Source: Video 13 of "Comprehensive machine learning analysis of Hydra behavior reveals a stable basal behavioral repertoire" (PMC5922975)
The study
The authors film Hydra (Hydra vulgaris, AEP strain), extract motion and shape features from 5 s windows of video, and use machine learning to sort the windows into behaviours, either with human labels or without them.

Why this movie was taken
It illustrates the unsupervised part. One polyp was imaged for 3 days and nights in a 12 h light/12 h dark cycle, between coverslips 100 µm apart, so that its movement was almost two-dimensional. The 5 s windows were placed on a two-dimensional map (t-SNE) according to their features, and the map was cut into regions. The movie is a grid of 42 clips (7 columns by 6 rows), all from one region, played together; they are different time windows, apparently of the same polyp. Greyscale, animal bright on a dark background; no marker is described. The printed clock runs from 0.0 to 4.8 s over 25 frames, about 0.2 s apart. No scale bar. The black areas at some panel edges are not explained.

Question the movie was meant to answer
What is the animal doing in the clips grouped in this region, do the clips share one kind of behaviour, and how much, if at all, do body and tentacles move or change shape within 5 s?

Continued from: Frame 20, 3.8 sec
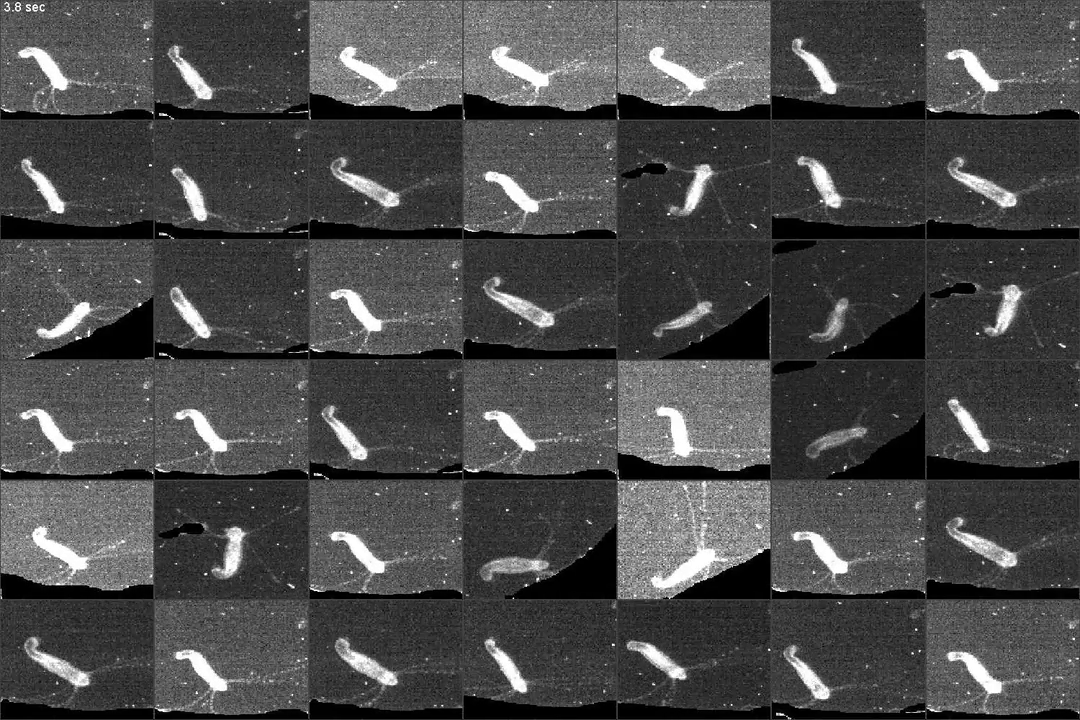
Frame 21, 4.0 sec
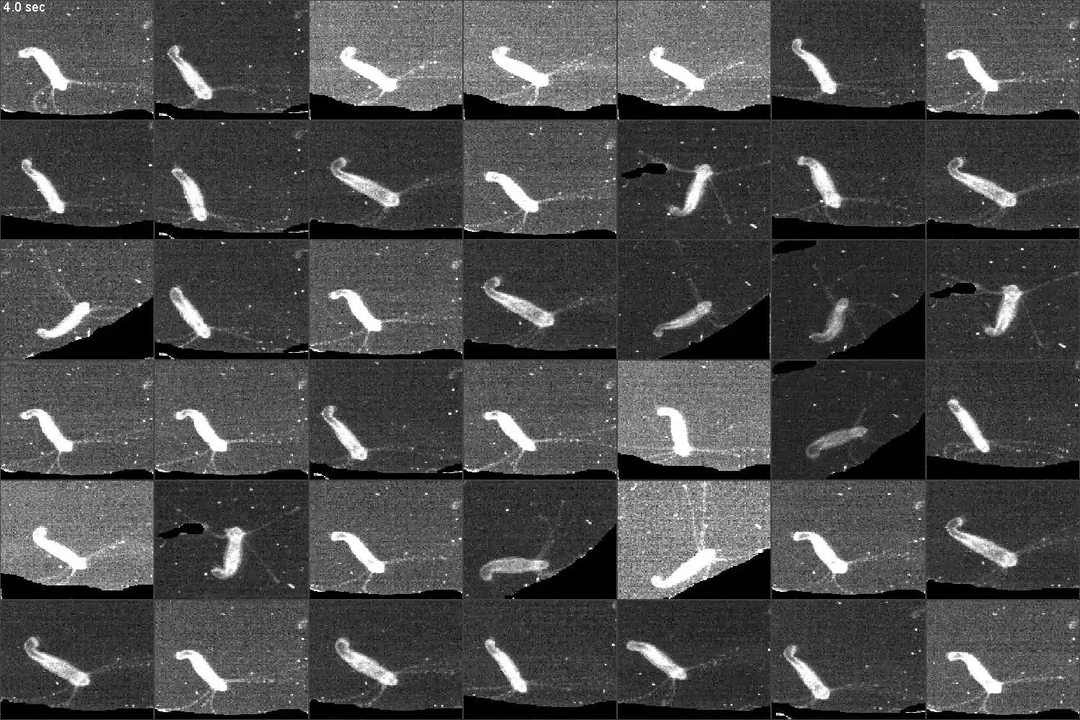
The polyp continues the two patterns through 4.0 s: slow elongation of the column in four clips, by about 2 to 7% since the start, and a held posture in most others. No column shortens.

In the dim clip with the paired tentacles, the straighter strand and the curved one are visible together, each along its earlier course, and they diverge some way out from the oral end. They are two thin, relaxed tentacles lying close together near their bases, and neither shortens or thickens.

On the opposite side of that oral end the polyp is moving another tentacle. Its thin lines have drawn together into a thicker, blurred patch near the mouth, as contraction of its longitudinal muscle processes would make it do. Part of it lies beyond the visible area, so bending or folding of the tentacle could look the same. The column beside it stays still, so whatever drives this is local to the tentacle.

The group still looks like an extended polyp with its tentacles out, either holding still or slowly lengthening.

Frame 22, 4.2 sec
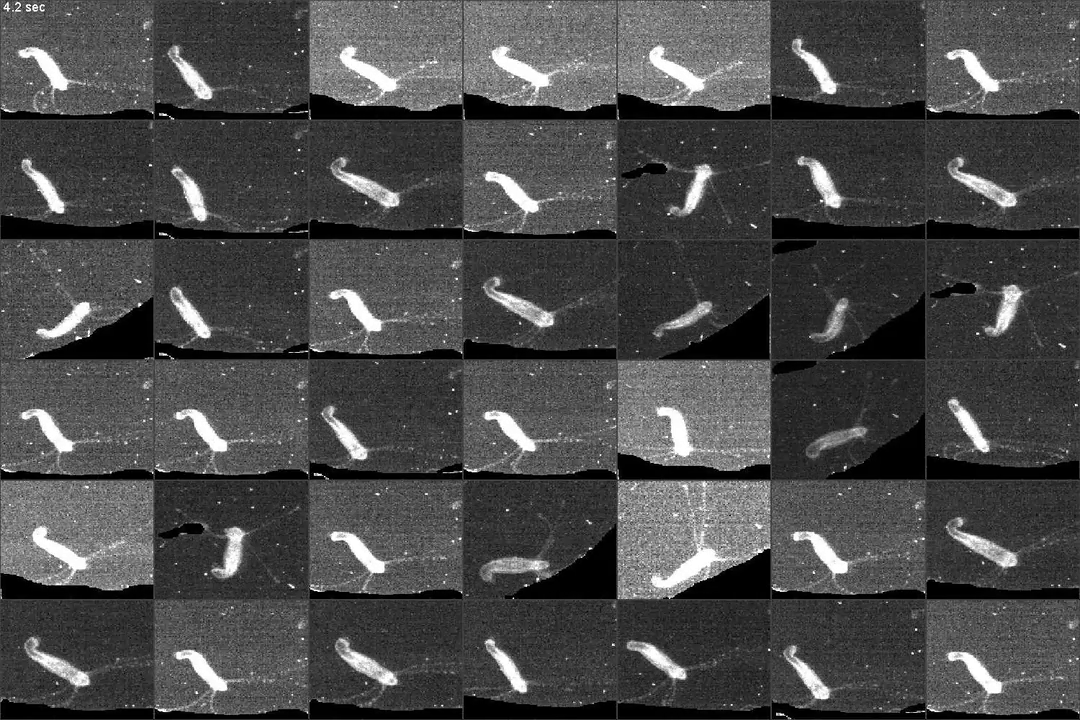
The polyp moves one tentacle more clearly at 4.2 s, in the dim clip with the paired tentacles. On the side of the oral end opposite that pair, a tentacle that was thin and spread has become a compact, brighter clump close to the mouth. Shortening and thickening toward the mouth is what contraction of its longitudinal muscle processes should produce, so this is probably a local tentacle contraction, although folding near the hidden edge could look similar. The column keeps its length, so the movement does not spread to the body.

In the same clip the straighter of the paired strands fades again, and in another dim clip the distal part of a tentacle also becomes harder to follow. Those strands keep their courses and do not thicken, so their fading is probably noise.

Elsewhere the column still lengthens slowly in the four elongating clips and holds its shape in most others.

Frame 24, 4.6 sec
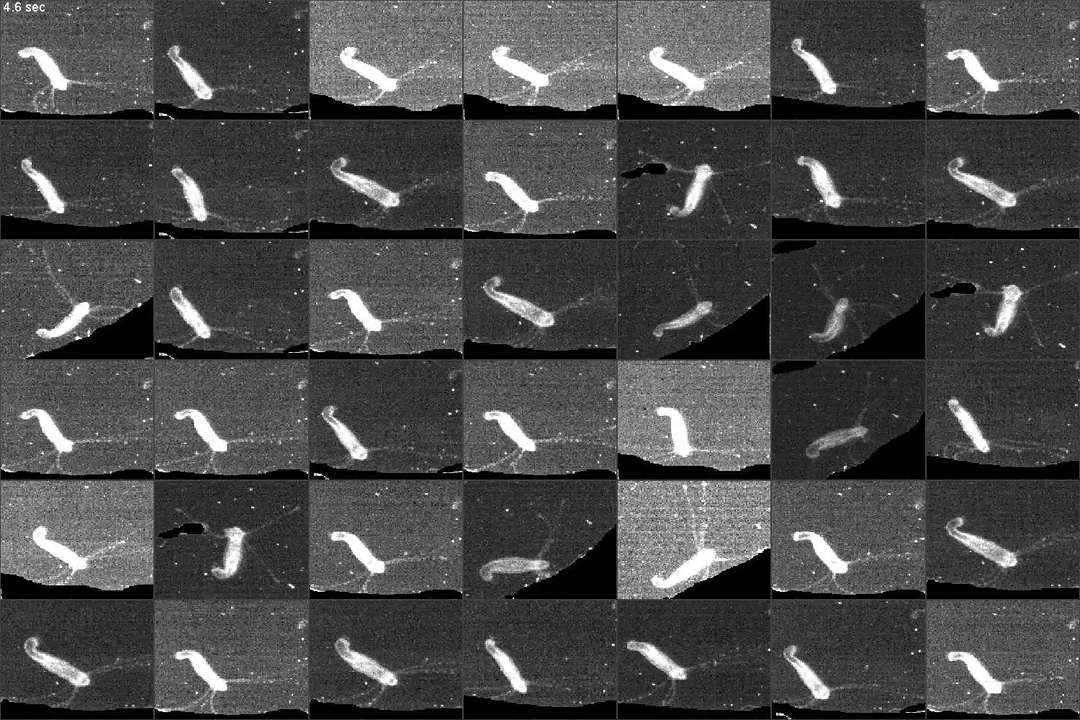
The polyp keeps the moving tentacle bunched near the mouth at 4.6 s, in the dim clip with the paired tentacles, so this was not a one-frame flicker. Faint distal tentacles that were hard to follow in the dim clips are partly traceable again along their earlier courses, which supports relaxed tentacles near the noise level there.

The column continues its slow elongation in four clips and holds its length, width and bent end in most others. The windows are almost complete, and together they cover about three minutes of polyp time without a contraction of the body. In other work, Hydra contracts about once every 10 to 30 min (PMC10396340), so these clips probably come from the intervals between contractions.

Slow elongation in some windows fits such an interval, because a contracted polyp has to lengthen again and may still be finishing when most of its length is regained. That order is a guess, since no clip shows what came before. Nerve firing that moves nothing would also escape notice.

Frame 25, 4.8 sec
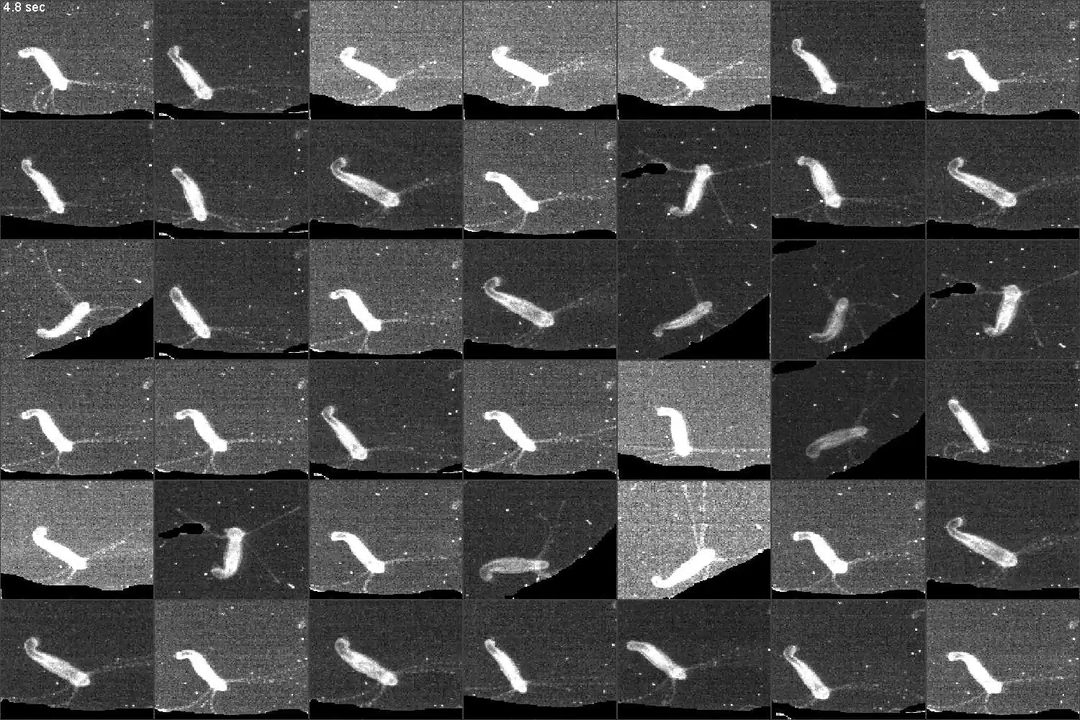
The polyp ends the windows in two conditions. In four clips it has slowly elongated: between the first and last second the column lengthened by about 5% in three and 2% in the fourth, and narrowed by about 6 to 8%, with little change in outline area. Two more clips show a gain of only about 1%. In the rest the column matches its start. No contraction pulse of the body occurs in any clip.

In the dim clip with the paired tentacles, the straight and curved strands are again visible together, diverging some way out from the oral end, as two relaxed tentacles. The tentacle on the other side of the mouth stays bunched, the one probable tentacle contraction.

The clips therefore share an extended posture and the absence of contraction more strictly than they share stillness. Low muscle tone, gut fluid pressure and elastic mesoglea probably hold the still ones. Many clips repeat nearly the same posture, heading and surroundings, so the polyp probably supplied them from a few long bouts, and they are not 42 independent observations.

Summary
Hydra changes shape by working two muscle layers against its gut fluid: ectodermal processes shorten the column, while endodermal ones narrow and lengthen it. From other work, separate nerve circuits are active during contraction bursts and during elongation (PMC7452734). At 0.0 s the polyp was partly extended in all 42 clips, usually with the probable foot end bent and thin tentacles reaching from the oral end. In most clips the column then kept its length, width and bend to 4.8 s. In four clips it slowly elongated, detectably from about 1 s: by the last second it was about 5% longer in three and 2% longer in the fourth, and 6 to 8% narrower, with little change in outline area. The narrowing was strongest in the half nearer the foot and deepened in place, so no constriction travelled along the body. From about 3.4 s, one tentacle in a dim clip drew into a thick clump near the mouth, probably a local contraction. No column contracted. Low muscle tone, fluid pressure and elastic mesoglea probably hold the still posture, but the movie measures none of them.

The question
The polyp is extended, with its tentacles out, and either rests or slowly lengthens. The clips share this posture and the absence of contraction, but not complete stillness: four elongate clearly, two more by about 1%, and the column in the rest shows no consistent change. Some tentacle ends also drift by a few percent of body length. For comparison, in another group from the same study, labelled fast elongation, the column typically lengthened by about 11% and narrowed by about 15% in the same time, and nearly every clip moved. The movie answers clearly for fast body movement, and partly for slow elongation, because a column lengthening by much less than 1% in 5 s would look still. Bend and heading differ, and repeated scenes mean that the clips are not 42 independent examples, although no two share a frame.

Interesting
1. The polyp narrows mainly in the lower column as it elongates, and in two of the four clips the oral end advances while the foot end moves little. This could be a local squeeze by circular muscle, or recoil above an anchored foot. I am fairly sure of the pattern, not of its cause. Calcium imaging of each muscle layer would help separate these.

2. The polyp can move one tentacle while its column and the other visible tentacles stay still, as the bunching tentacle suggests. I am fairly sure that it moved, less sure that it contracted, since part of it is hidden. A wider view with muscle calcium imaging would test this.

3. The polyp recurs in a few kinds of surroundings, mostly in similar postures and headings, and only some windows show elongation. The still windows may be late in a long interval between contractions and the elongating ones earlier, while length is being regained. This is a guess; recording times, and the time since the last contraction for each clip, would test it.

